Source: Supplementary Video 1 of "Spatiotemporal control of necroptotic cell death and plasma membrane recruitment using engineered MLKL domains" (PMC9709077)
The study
The authors build light-controlled versions of MLKL, the executioner protein of necroptosis, by fusing parts of it to CRY2olig, a plant photoreceptor variant that self-associates in blue light. They express these in cultured human cells and test how the protein and the cells respond to illumination.

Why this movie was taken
It is a first test of the initial construct, MLKL residues 1-140 fused to CRY2olig and mCherry, in HEK293T cells exposed to blue light. Red is the mCherry-tagged MLKL fusion, showing where the protein is. Cyan is Sytox green (400 nM in the medium), a nucleic acid dye kept out by an intact plasma membrane. Single panel, both colours merged. The printed clock runs from 00:00 to 29:30, apparently min:s, in 60 frames, so about 30 s apart. The exact light schedule for this movie is not stated, and no scale bar is visible in the frames supplied.

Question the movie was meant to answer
What happens to the distribution of the MLKL fusion, and to the cells' shape and dye staining, during light exposure, and when?

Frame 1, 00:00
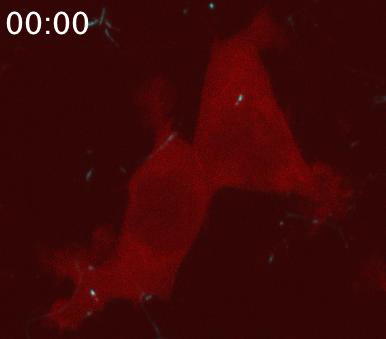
MLKL kills cells by attacking the plasma membrane. In necroptosis, RIPK3 phosphorylates its pseudokinase domain, freeing an N-terminal four-helix bundle that assembles into oligomers, binds membrane phosphoinositides and makes the bilayer leaky. This construct keeps essentially that bundle (residues 1-140) and replaces upstream control with CRY2olig, which self-associates within seconds to minutes of blue light in other work. The experiment therefore asks whether forced clustering is enough to send the fusion to the membrane and breach it, without RIPK3 signalling, which HEK293T cells are generally reported to lack. Exciting Sytox green normally takes blue light, so imaging itself could activate CRY2olig.

At the start, the fusion looks largely unassembled: mCherry is smooth through the cytoplasm of two touching cells, with no clear puncta or membrane rim. It is somewhat weaker over a broad central area in each, probably the nucleus, so the protein seems at least partly excluded from it. Diffuse signal cannot rule out small oligomers. Both cells are spread and angular, with extended processes, as expected of attached, healthy cells. Neither nucleus stains with Sytox, so their membranes still exclude the dye; the scattered Sytox-positive specks and threads are probably debris or extracellular DNA, not dying nuclei.

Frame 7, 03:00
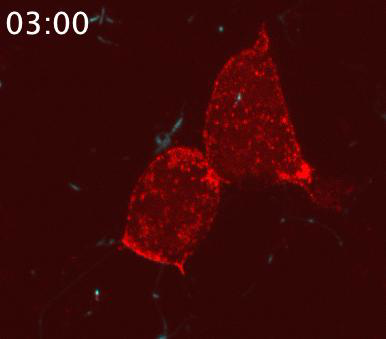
The fusion has assembled and much of it has gathered at the cell edge within three minutes, while the plasma membrane still excludes Sytox. mCherry is still diffuse at 00:30. By 01:00 it lines the retracting end of the lower cell, and by 01:30 both cells have puncta and patchy rims. These then brighten, as expected if light-clustered CRY2olig gives the four-helix bundles enough combined avidity to hold lipid. The smooth signal between them falls by only about a tenth, so much fusion seems to remain dispersed, although rounding could hide a larger loss. Puncta over the nuclear area may lie on membrane above or below it, or be cytosolic clusters. The brightest corners may partly reflect membrane gathered by retraction.

The cells are already pulling in their processes within the first 30 s, before any visible cluster, and their combined footprint is down by roughly a fifth at 01:00; the lower cell then rounds more. Oligomers too small to see may already be acting, perhaps through ion leak and actomyosin contraction, but phototoxicity is not excluded. Neither nucleus stains, so any early leak does not yet admit detectable dye. Sytox-positive specks left behind by the retreating lower cell support the debris reading.

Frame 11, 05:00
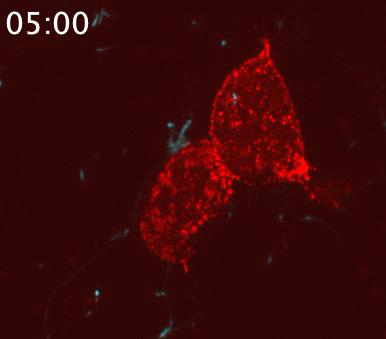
The lower cell is losing its hold on the substrate while its plasma membrane still keeps Sytox out. Its sharp trailing corner lets go by 03:30, leaving a smoother oval. Between 04:30 and 05:00 its free flank pulls in abruptly, turning from convex to slightly concave beside a persisting thin tether. Such a jump is too fast for steady swelling. Adhesions may be giving way under cortical tension, or the cell may be starting to lose internal pressure through a first breach. The smooth mCherry between its clusters has not yet dropped, so there is no sign that soluble protein is escaping in bulk, although cell height is not visible and volume cannot be judged.

The fusion is coarsening as well as accumulating: the lower cell's bright trailing rim breaks into patches, and larger clusters line the retracted flank. Small oligomers may be merging, or membrane carrying them may be folding; a change in focus as the cell rounds could add to this. The upper cell also gains coarser clusters but keeps its rim and anchored tips, narrowing only modestly. With both nuclei still unstained, membrane association and contraction precede detectable dye entry.

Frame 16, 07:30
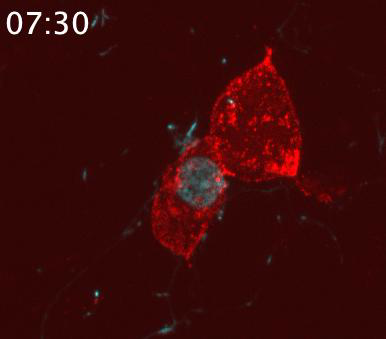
The lower cell's plasma membrane gives way between 05:00 and 05:30. As its free flank caves in deeply, the cell loses about a third of its mCherry within that single 30 s step, including the smooth signal between clusters, while the upper cell's signal is unchanged. Soluble fusion therefore probably pours out through a breach large enough to pass protein, which makes the collapse look like loss of cytosol and pressure rather than contraction alone. Clustered fusion largely stays, in the rim and patches.

Sytox follows at once: a trace over the nucleus at 05:30, clear by 06:00 and steadily brighter through 07:30, four and a half to five minutes after the first fusion at the cell edge. With a breach this large, the gradual rise may reflect a limited supply of dye filling many DNA sites as much as a narrow leak. The nucleus becomes smaller, rounder and more sharply outlined, perhaps through mild compaction, and draws a small point toward the contact with the upper cell by 07:00–07:30.

The flank fills out again by 06:30 without the lost mCherry returning. Relaxation of cortical tension or passive slumping seems likelier than osmotic swelling, since the barrier has already failed.

The upper cell still excludes Sytox despite strong mCherry, coarser clusters and a compact deposit at its retracting corner. Visible membrane clustering therefore does not immediately mean dye permeability; assembly state or membrane repair may set the delay.

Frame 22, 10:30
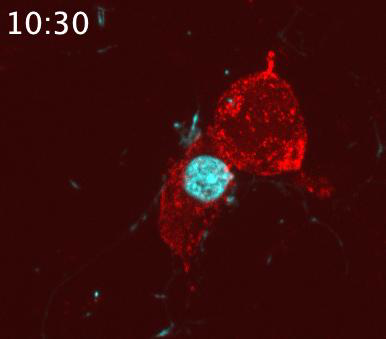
The lower cell's plasma membrane stays leaky rather than resealing: nuclear Sytox climbs in every frame and shows mottled chromatin with a bright inner focus, perhaps nucleolar. The near-steady rise fits dye being supplied slowly to many DNA sites, and so does not by itself show that the hole is small. Its nucleus also loses about a sixth of its area, consistent with chromatin compaction after ion balance is lost, but does not fragment; the small point toward the upper cell persists and sharpens. The cell body does not balloon, which gives little support to swelling as the cause of its earlier reshaping.

Its mCherry rim and clusters fade to a weaker, grainy signal, a further slow loss of about a tenth after the abrupt one. Because the upper cell dims much less, bleaching alone is unlikely; continued protein escape, membrane shedding or a focus shift could contribute.

The upper cell is now rounding. Its pointed end draws back into a dome, leaving a beaded, mCherry-rich tether, probably a retraction fibre still attached. Its nucleus remains Sytox-negative, so this cell too changes shape before detectable dye entry.

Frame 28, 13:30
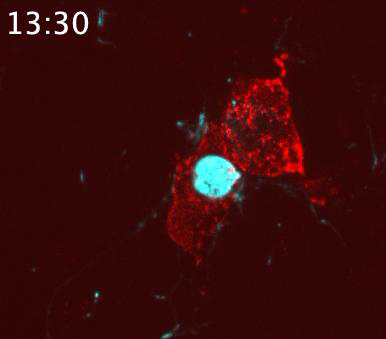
The upper cell is now following its neighbour's path: rounding and coarsening of the fusion, then membrane failure. Its dome holds until about 11:30–12:00. From 12:00 to 13:30 its free flanks pull in and straighten, leaving an angular body between anchored corners. The smooth mCherry between clusters drops by about a fifth at its faintest from 12:00 to 13:00, and roughly a tenth of the cell's total signal is gone by 13:30, so diffuse fusion is probably leaving through a breach while clusters stay. Loss of cytosol and pressure could therefore explain the collapse, although cortical tension may add to it. A faint mCherry haze outside the newly drawn-in flank may be thin membrane left behind or a bleb.

A weak Sytox tint appears over its nuclear area around 13:00 and is clearer by 13:30, about 12 minutes after visible membrane clustering, versus five in the lower cell. In both cells inward collapse and loss of soluble fusion come with, or just before, the first staining, which fits the collapse being an early sign of the breach rather than its cause. The upper cell's loss is slower and smaller, so its first opening may be smaller.

The lower cell's nucleus keeps gaining Sytox until most chromatin mottling is lost, partly through display saturation; its body changes little.

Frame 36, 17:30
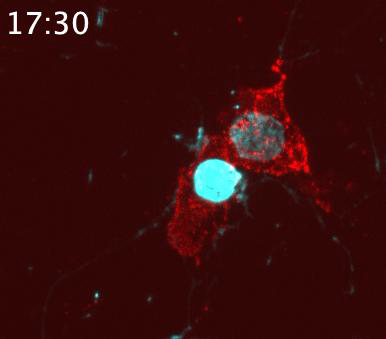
The upper cell's plasma membrane has now failed as well: the faint nuclear tint strengthens steadily to 17:30 without reversing, confirming Sytox entry from about 13:00. The ramp is about half as steep as the lower cell's was, which suits a smaller leak here, with DNA sites filling over minutes. The stained chromatin is mottled, and the nucleus shrinks by roughly a fifth to a quarter in area as it becomes rounded and sharply outlined, much as the lower one did. Chromatin may be compacting as ions equilibrate; there is no fragmentation.

The cell body keeps collapsing rather than ballooning. Its flanks and far edge cave in between the beaded tether and the anchored corner, while the shoulder away from the tether thins to a faint mCherry remnant. Continuing loss of cytosol through the leak could do this, helped by residual tension on adhesions. So inward collapse continues during dye entry here, unlike the lower cell, which filled out.

Coarse mCherry clusters over the nucleus thin out, while the rim and a mesh around dark gaps at the anchored corner persist. Membrane-bound protein may be retained as looser clusters disperse or leave, though focus could contribute.

The lower cell's nucleus is almost uniformly saturated, so its further uptake can no longer be judged.

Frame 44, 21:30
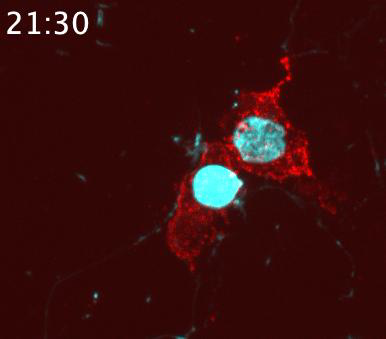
Dye keeps entering the upper cell, so its plasma membrane stays open without resealing or visibly bursting. Nuclear Sytox climbs gradually through 21:30, sharpening the contrast between dense and sparse chromatin. About 8.5 minutes after its first tint this nucleus is still unsaturated, whereas the lower one lost most of its mottling within about 7.5, which suggests a smaller net leak here, although DNA accessibility could differ. The nucleus narrows slightly but does not fragment.

Collapse has largely stalled: the cell keeps its angular outline, beaded tether and anchored corner, with no ballooning. Loss of ATP and ion gradients may have stopped active contraction, leaving a corpse held by residual adhesions. mCherry persists along the edge, tether and corner mesh, consistent with clustered fusion staying bound to membrane while the breach remains open.

The lower cell's body is nearly static. Its mCherry looks more rim-like at 21:30, but a small focus shift could explain that.

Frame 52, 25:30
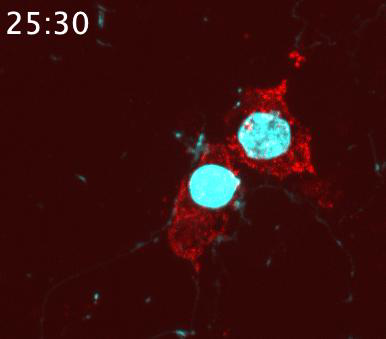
The upper cell has lost its beaded tether, while dye keeps entering through its open plasma membrane. The strand thins between beads at 22:00 and is no longer visibly continuous by 23:00. Its outer beads gather into a compact, mCherry-rich cluster, probably pinched-off membrane vesicles still stuck to the substrate or a fibre. A beaded membrane tube can break this way once its actin support is lost, though a residual thread too faint to see is possible. The cell's own stub stays pointed and hardly recoils, which supports the idea that active contraction has ended. The fragment stays bright, so the clustered fusion remains with membrane after separation.

Nuclear Sytox climbs until much of the chromatin pattern is saturated, about 12.5 minutes after the first tint, again slower than in the lower cell. A faint Sytox-positive patch beside the nucleus from 23:00 could be extranuclear nucleic acid or debris. Neither body balloons and neither nucleus fragments.

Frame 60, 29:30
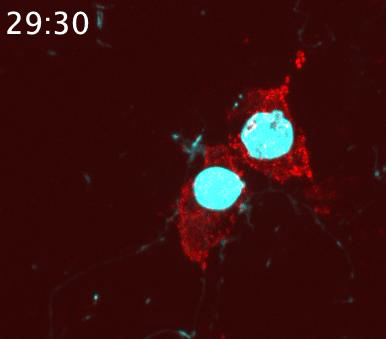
The upper cell's membrane is still open at the end of the movie: its nucleus keeps taking up Sytox until nearly all chromatin mottling is masked, about 16 minutes after the first tint. A few dark gaps remain, some overlain by mCherry. The Sytox-positive patch beside this nucleus brightens into a lobe joined to its edge, so a nuclear bulge or herniation now seems likelier than the debris suggested earlier. Neither nucleus fragments.

Its remaining membrane is still remodelling, probably passively: the detached mCherry cluster becomes elongated, and by 29:00 a new bead sits at the tip of the stub, consistent with further tube pearling. The lower cell's outer flank draws in slightly, perhaps as adhesions slacken, without ballooning.

Overall, both cells show membrane clustering and contraction before dye entry, then retain membrane-associated fusion. That supports clustering as the trigger, but with two cells and no visible control, phototoxicity cannot be excluded.

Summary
MLKL's N-terminal helical bundle can make the plasma membrane leaky once oligomerised; here CRY2olig clustering in blue light replaces RIPK3 control. At 00:00 the fusion is diffuse in the cytoplasm of two spread cells whose nuclei exclude Sytox. Processes retract within the first 30 s, and by 01:30 both cells have puncta and patchy rims, which coarsen while much diffuse fusion remains. The lower cell detaches and its flank collapses; between 05:00 and 05:30 it loses about a third of its mCherry, probably soluble fusion escaping through a breach, and Sytox tints its nucleus from 05:30–06:00. Its outline then partly refills. The upper cell holds out longer, rounds by 10:30, collapses inward and begins losing diffuse mCherry from about 12:00, and stains from about 13:00. Both nuclei fill over minutes and shrink without fragmenting, so the membranes stay open. Neither cell visibly balloons. Shape change largely stalls by 21:30, although a tether of the upper cell breaks up at 22:00–23:00. Some fusion stays at the cell edges and in the fragment through 29:30, probably on membrane.

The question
The movie answers the descriptive question clearly for these two cells. The fusion is diffuse at 00:00–00:30 and forms puncta and edge rims by 01:30–03:00. Processes begin to retract just before, followed by rounding and inward collapse (05:00–05:30 and 12:00–13:30). The collapse coincides with loss of soluble mCherry, abrupt in the lower cell and gradual in the upper. Nuclear Sytox appears with it or just after, by 06:00 in the lower cell and about 13:00 in the upper, and keeps rising (21:30, 29:30).

It answers the causal question only partly. The order supports clustering as the trigger, but this movie shows no dark, CRY2olig-mCherry-only or non-expressing control. Other films of the study help: when one FLAG-MLKL fusion cell is lit focally it collapses while unlit neighbours keep diffuse fusion, and GCaMP6-expressing bystanders keep their shape while a FLAG-MLKL fusion cell in the same field dies. Those are a different construct and possibly different light doses, so phototoxicity here is less likely but not excluded. Edge signal also does not prove insertion into the plasma membrane.

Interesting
1. Retraction precedes widespread puncta by about a minute and dye entry by several. Small oligomers may leak ions and drive actomyosin contraction. The order is fairly certain, the cause is not. In the study's film of the related FLAG-MLKL fusion, GCaMP6 brightens within a minute of light, so calcium entry is a candidate. Remove extracellular calcium or inhibit ROCK, and compare with illuminated CRY2olig-mCherry cells.

2. The upper cell keeps Sytox out about seven minutes longer despite strong mCherry, then loses diffuse fusion more gradually and stains at about half the rate. Membrane repair or fewer active oligomers could explain this; with two cells, confidence is low. ESCRT-III components including CHMP2A delay MLKL killing in other work [PMC9622947]. Relate delay to expression across many cells, and deplete CHMP2A.

3. Nuclear deformation: the lower nucleus carries a point toward the neighbouring cell from about 07:00, almost as soon as dye outlines it, and keeps it to the end, whereas a Sytox-positive lobe joins the upper nucleus only late, by 29:30. The early point may be a nucleus pinned at the cell contact during collapse; the late lobe may be chromatin herniating through a weakened lamina. The shapes are visible, but both explanations are guesses. Image lamin B1 and a nuclear-localised fluorescent protein in three dimensions.

